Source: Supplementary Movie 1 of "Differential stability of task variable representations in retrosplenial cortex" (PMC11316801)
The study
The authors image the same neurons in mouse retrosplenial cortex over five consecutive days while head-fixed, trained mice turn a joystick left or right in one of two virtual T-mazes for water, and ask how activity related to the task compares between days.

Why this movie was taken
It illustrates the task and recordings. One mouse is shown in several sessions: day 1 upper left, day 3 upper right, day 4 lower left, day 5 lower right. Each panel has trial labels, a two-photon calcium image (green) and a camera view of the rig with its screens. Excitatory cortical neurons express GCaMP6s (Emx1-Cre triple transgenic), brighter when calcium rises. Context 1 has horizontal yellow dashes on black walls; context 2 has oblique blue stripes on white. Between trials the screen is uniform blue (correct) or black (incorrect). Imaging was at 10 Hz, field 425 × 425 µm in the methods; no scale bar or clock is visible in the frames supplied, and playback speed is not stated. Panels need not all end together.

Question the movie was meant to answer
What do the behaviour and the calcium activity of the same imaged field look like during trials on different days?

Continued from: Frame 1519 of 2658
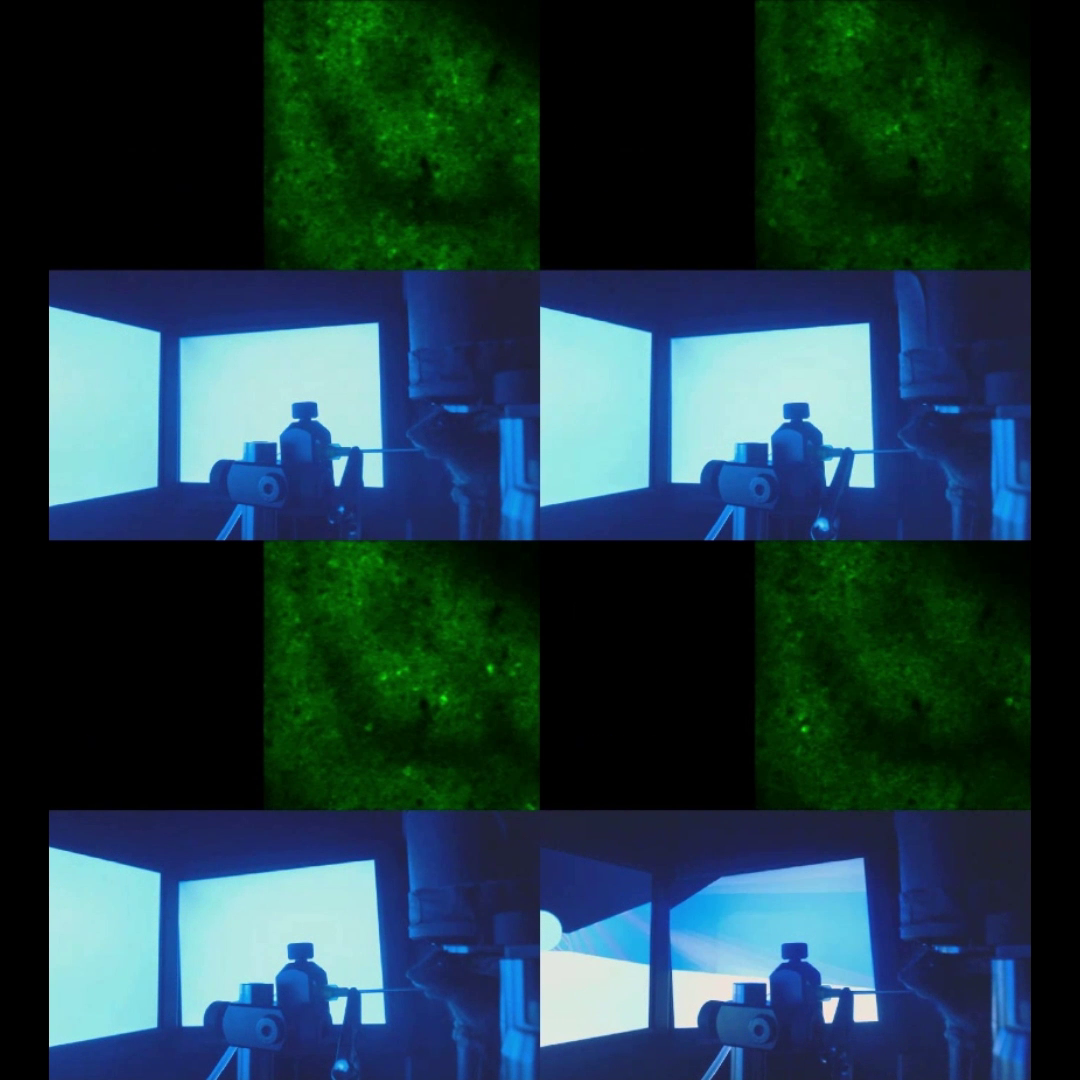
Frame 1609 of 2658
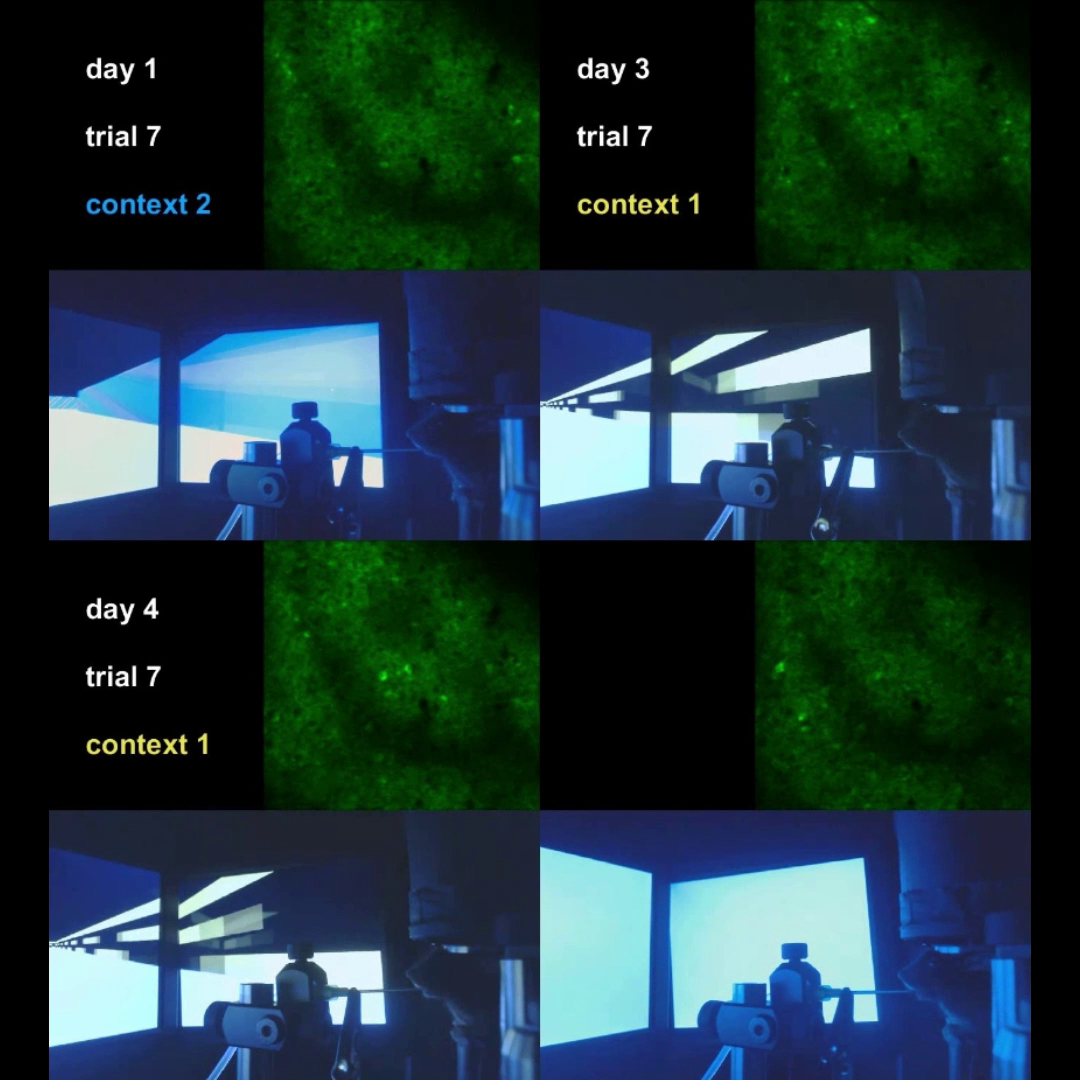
The mouse completes its sixth correct trial on day 5 too, then starts trial 7 on the other days, in context 2 on day 1 and context 1 on days 3 and 4. On day 1 neurons at the gap-side border brighten in the first half of the corridor, as the gap-side neuron did in the two preceding context 2 runs. That early response looks repeatable, but the same neuron was also bright early in context 1 in trial 3, so it is not a mark of this maze. The corridor passes at the same rate in both, so shared visual flow or trial progress could supply the drive.

On day 4 the cells bright around the last turn and outcome fade, including the one beside the gap, while a mid-field pair stands out as context 1 begins. One may be the cell that peaked early in context 1 on trial 3. It was already faintly visible under the outcome screen, so it is not purely a response to the new maze.

On day 5 the goal-arm cell dims during the outcome and another far-edge neuron brightens well after screen onset, a delay that fits reward consumption, licking or waiting, or spontaneous firing. Top-border cells glow on day 3 at trial start.

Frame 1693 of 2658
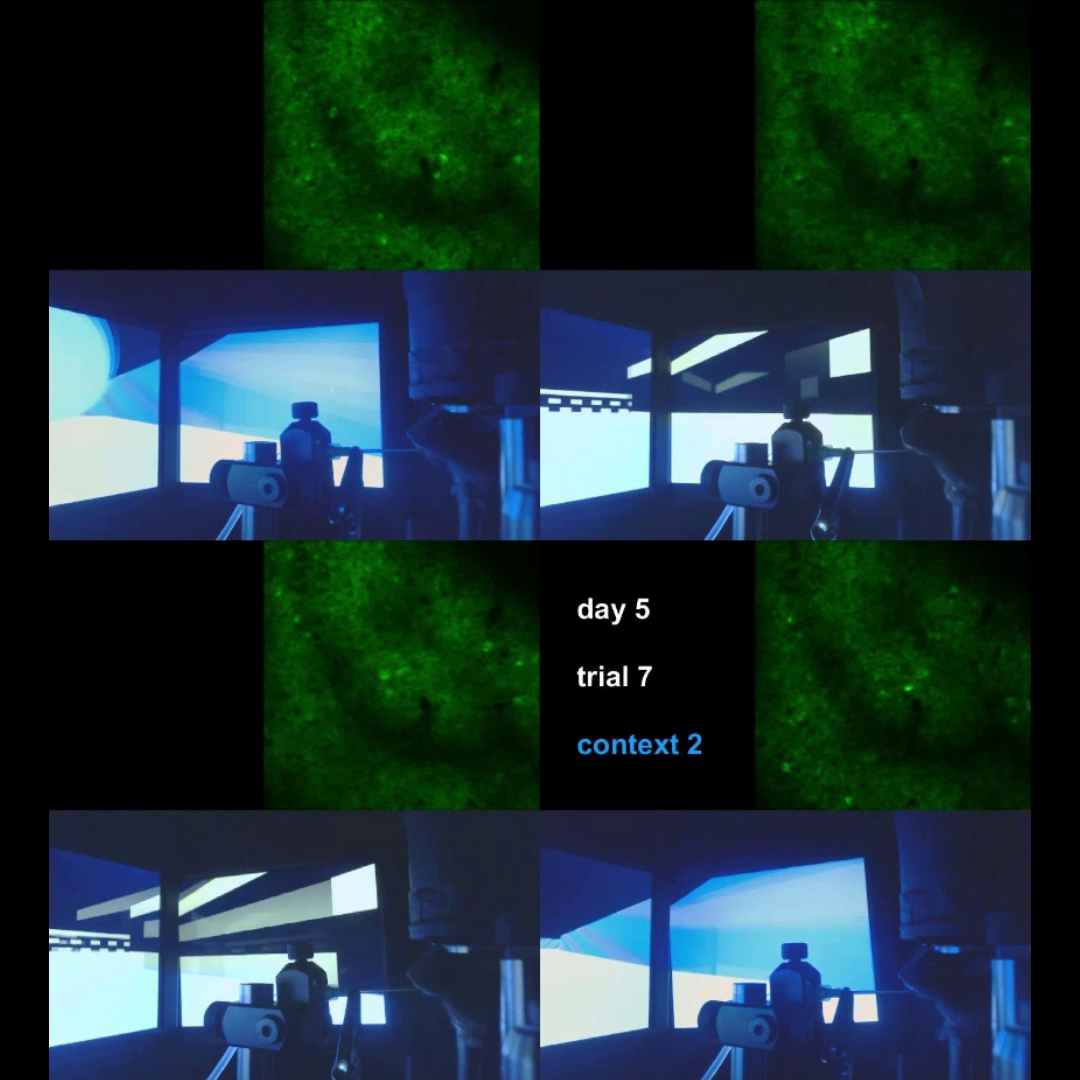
The retrosplenial population passes activity between cells on day 1 as the mouse moves from the context 2 corridor into the goal arm, where the sphere looms with no outcome yet. The gap-side neuron dips in mid-corridor, brightens a second time around the turn and then fades in the arm, while a neuron near the bottom border lights up around the turn. Last, a cell beside the vessel-like gap begins to rise as the sphere fills the view. It matches the cell seen beside the gap during day 4's last outcome, and its rise starts before the outcome screen, so it cannot be purely reward-driven. Turn-related input or the growing sphere could recruit it.

On day 4 the mid-field pair fades within the context 1 corridor, then a cell between mid-field and the gap-side border brightens. This broadly repeats the mid-field-to-gap-side order of trial 3, supporting run-phase tuning, though the later neuron differs from the earlier gap-side one.

On day 3 the gap-side neuron brightens strongly early in the context 1 corridor, its strongest response on that day so far. Day 5 is in its trial 7 corridor in context 2, where a far-edge cell is bright early and then mid-field cells brighten. These lie apart from the earlier outcome cell, which stays dim, so separate neurons serve the two phases.

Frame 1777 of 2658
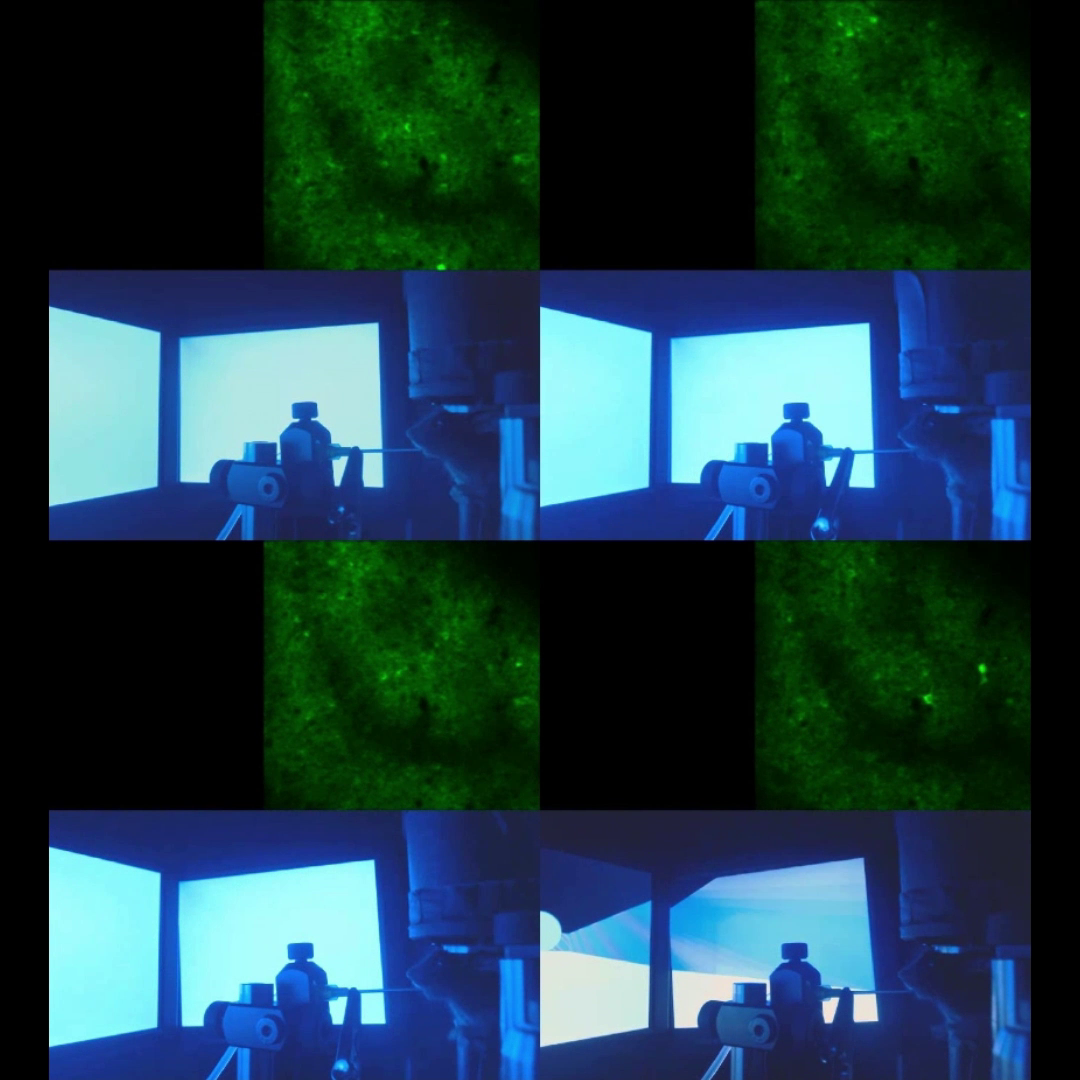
Retrosplenial neurons on day 5 take over from one another as the mouse goes from the context 2 corridor into the goal arm. The mid-field cells fade in the corridor, a cell between the vessel-like gap and its nearest border brightens strongly in the arm, and then a cell touching the gap joins as the sphere nears. The first of these matches the day 4 cell that lit up around its context 2 turn, so the same neuron probably carries a turn or goal-arm signal on both days. The second sits closer to the gap than the cell seen there on days 1 and 4, so it is probably a neighbour; the order is similar, but not every member is the same. The day 5 pair is active before any outcome, so reward is not needed; turning, goal view or movement could drive it.

Days 1, 3 and 4 reach a seventh correct outcome. On day 1 a bottom-border neuron brightens well after the screen changes, and a mid-field cell is bright later, which fits licking, waiting or spontaneous firing. On day 3 top-border cells brighten during context 1 goal approach and stay lit into the outcome, although GCaMP6s decay may prolong that signal.

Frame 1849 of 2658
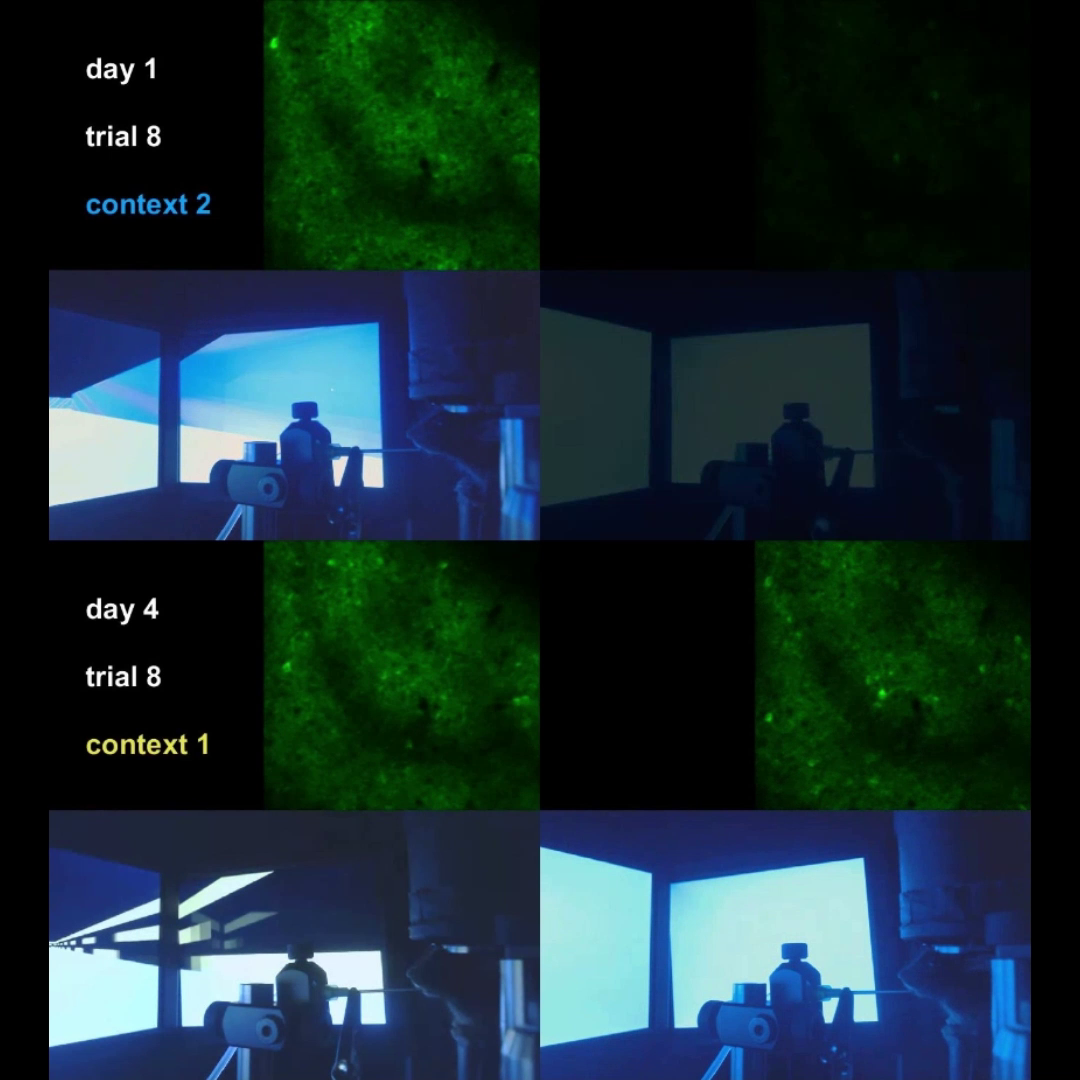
Retrosplenial activity on day 5 moves from the late-run pair to mid-field cells as the mouse gets its seventh correct outcome. The gap-touching cell and its border-side neighbour stay bright as the sphere looms, then dim over the first part of the outcome, so their activity belongs to the goal approach more than to reward. Mid-field cells rise after screen onset and one becomes strong while the view is constant. It lies close to the outcome cell of trials 2 and 5 but is a separate neuron, and that earlier cell is only faint. So late-outcome firing recurs on day 5 in this patch of cortex, carried by different cells on different trials. Consumption, licking, waiting or spontaneous firing could each do this.

Day 3 cells also brighten late in the outcome, just before the editing blackout. On day 4 a top-border cell, matching the one bright at the start of trial 3, lights up under the outcome screen before context 1 appears, confirming that this activity can begin between trials. A far-edge cell stands out as trial 8 starts.

On day 1 a far-edge neuron is bright from the first moments of the context 2 corridor. The image changes abruptly at that changeover, so its onset is probably missing. The gap-side neuron is weak there, though a close neighbour glows.

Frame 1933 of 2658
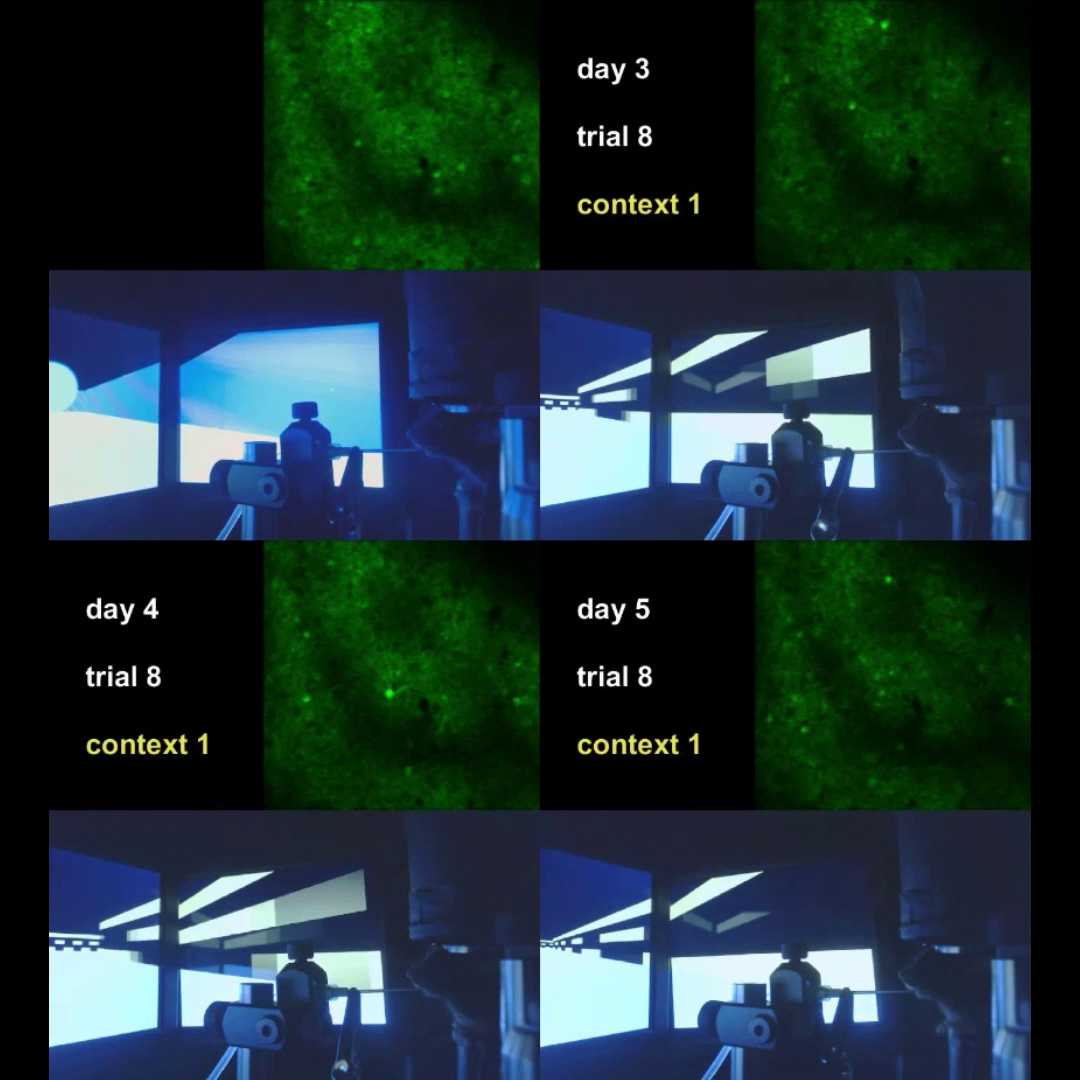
The same apparent retrosplenial neuron is active at different task phases on different days. On day 5 the strong mid-field cell of the outcome passes its peak while the screen is still constant, carries on across the changeover and fades within the context 1 corridor. On day 4 the cell at the matching position relative to the vessel-like gap, dim at trial start, brightens strongly late in its own context 1 corridor. If it is one neuron, its calcium rise is neither exclusive to outcome nor dependent on reward, which weakens a consumption or waiting account; day-to-day retuning, shared movement or variable firing all remain possible.

On day 3 a cell beside the gap likewise carries its activity through the changeover and fades within the corridor. It lies elsewhere around the gap from the bright cell of trial 1, so it is not a repeat of that response. Cells in mid-field and near the top border then stand out. A near-top cell also stays bright early in the day 5 run, but its position does not match day 3's.

On day 1 the far-edge neuron fades before the turn, and other cells take over in the goal arm, including one beside the gap at a new position. Goal approach on this day thus recruits gap-adjacent tissue again, but not the same cell as in trial 7.

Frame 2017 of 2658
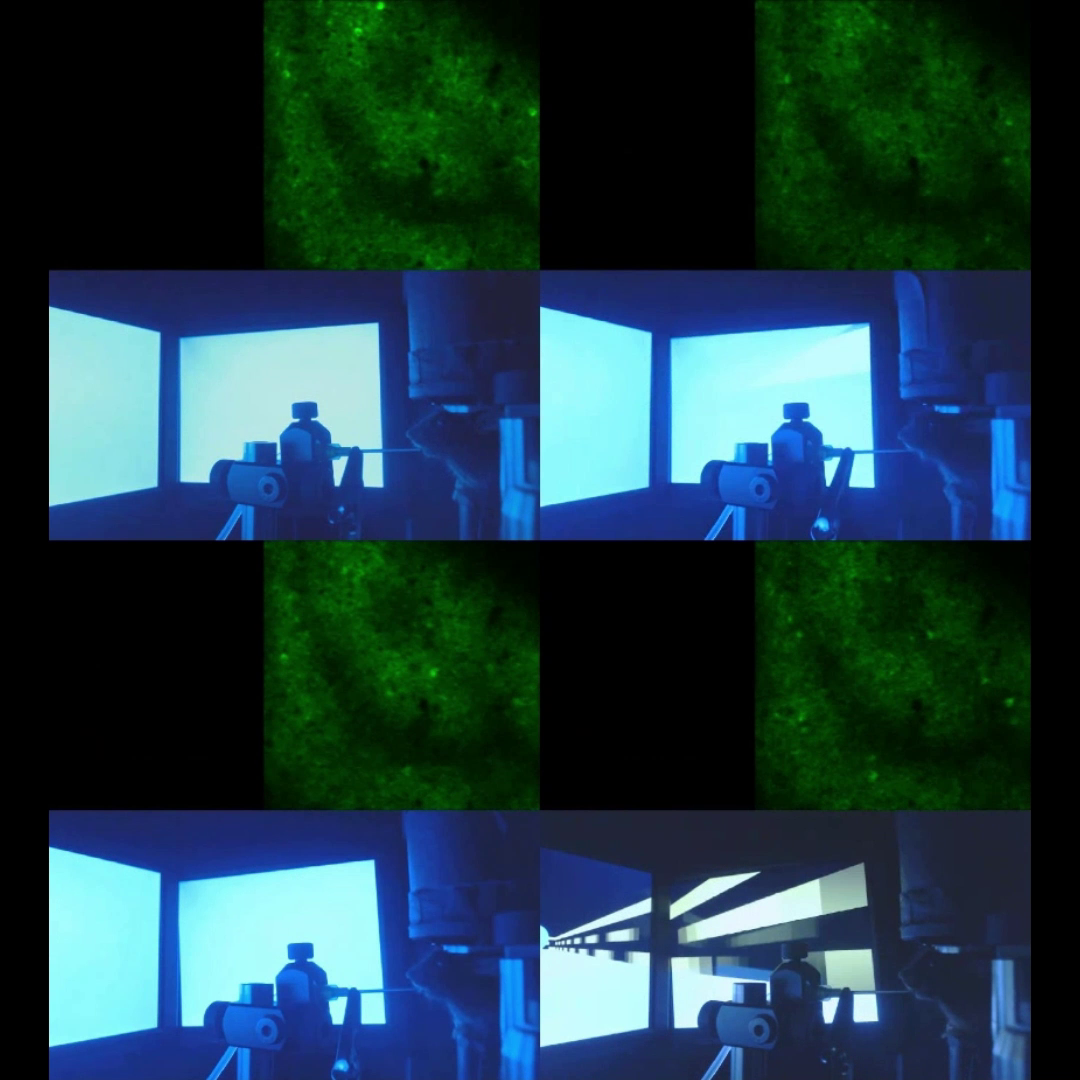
Day 4's retrosplenial neurons hand off again along the trial. The mid-field cell bright at the end of the context 1 corridor declines gradually through the turn and goal arm, still about half as bright when the sphere appears. A second cell, between mid-field and the gap-side border, rises in the goal arm and is strong as the outcome screen appears. It is not the cell that stood out beside the gap at day 4's trial 6 outcome, which stays dim, so the two mazes do not share one outcome cell here. The slow decline of both fits GCaMP6s carrying run activity forward.

Days 1, 3 and 4 have now reached an eighth correct outcome. On day 1, a cell toward the gap-side border flares shortly after reward is signalled, and top-border cells are bright later under the unchanged screen, which fits licking, waiting or spontaneous firing. Day 3's early-run cells fade, leaving goal approach sparse.

On day 5, a near-top cell dims as one above the gap brightens late in the corridor and then weakens. The gap-side neuron peaks at the end of the corridor too and declines through the turn, as it has on most runs, which fits a junction-approach signal better than a response to turning.

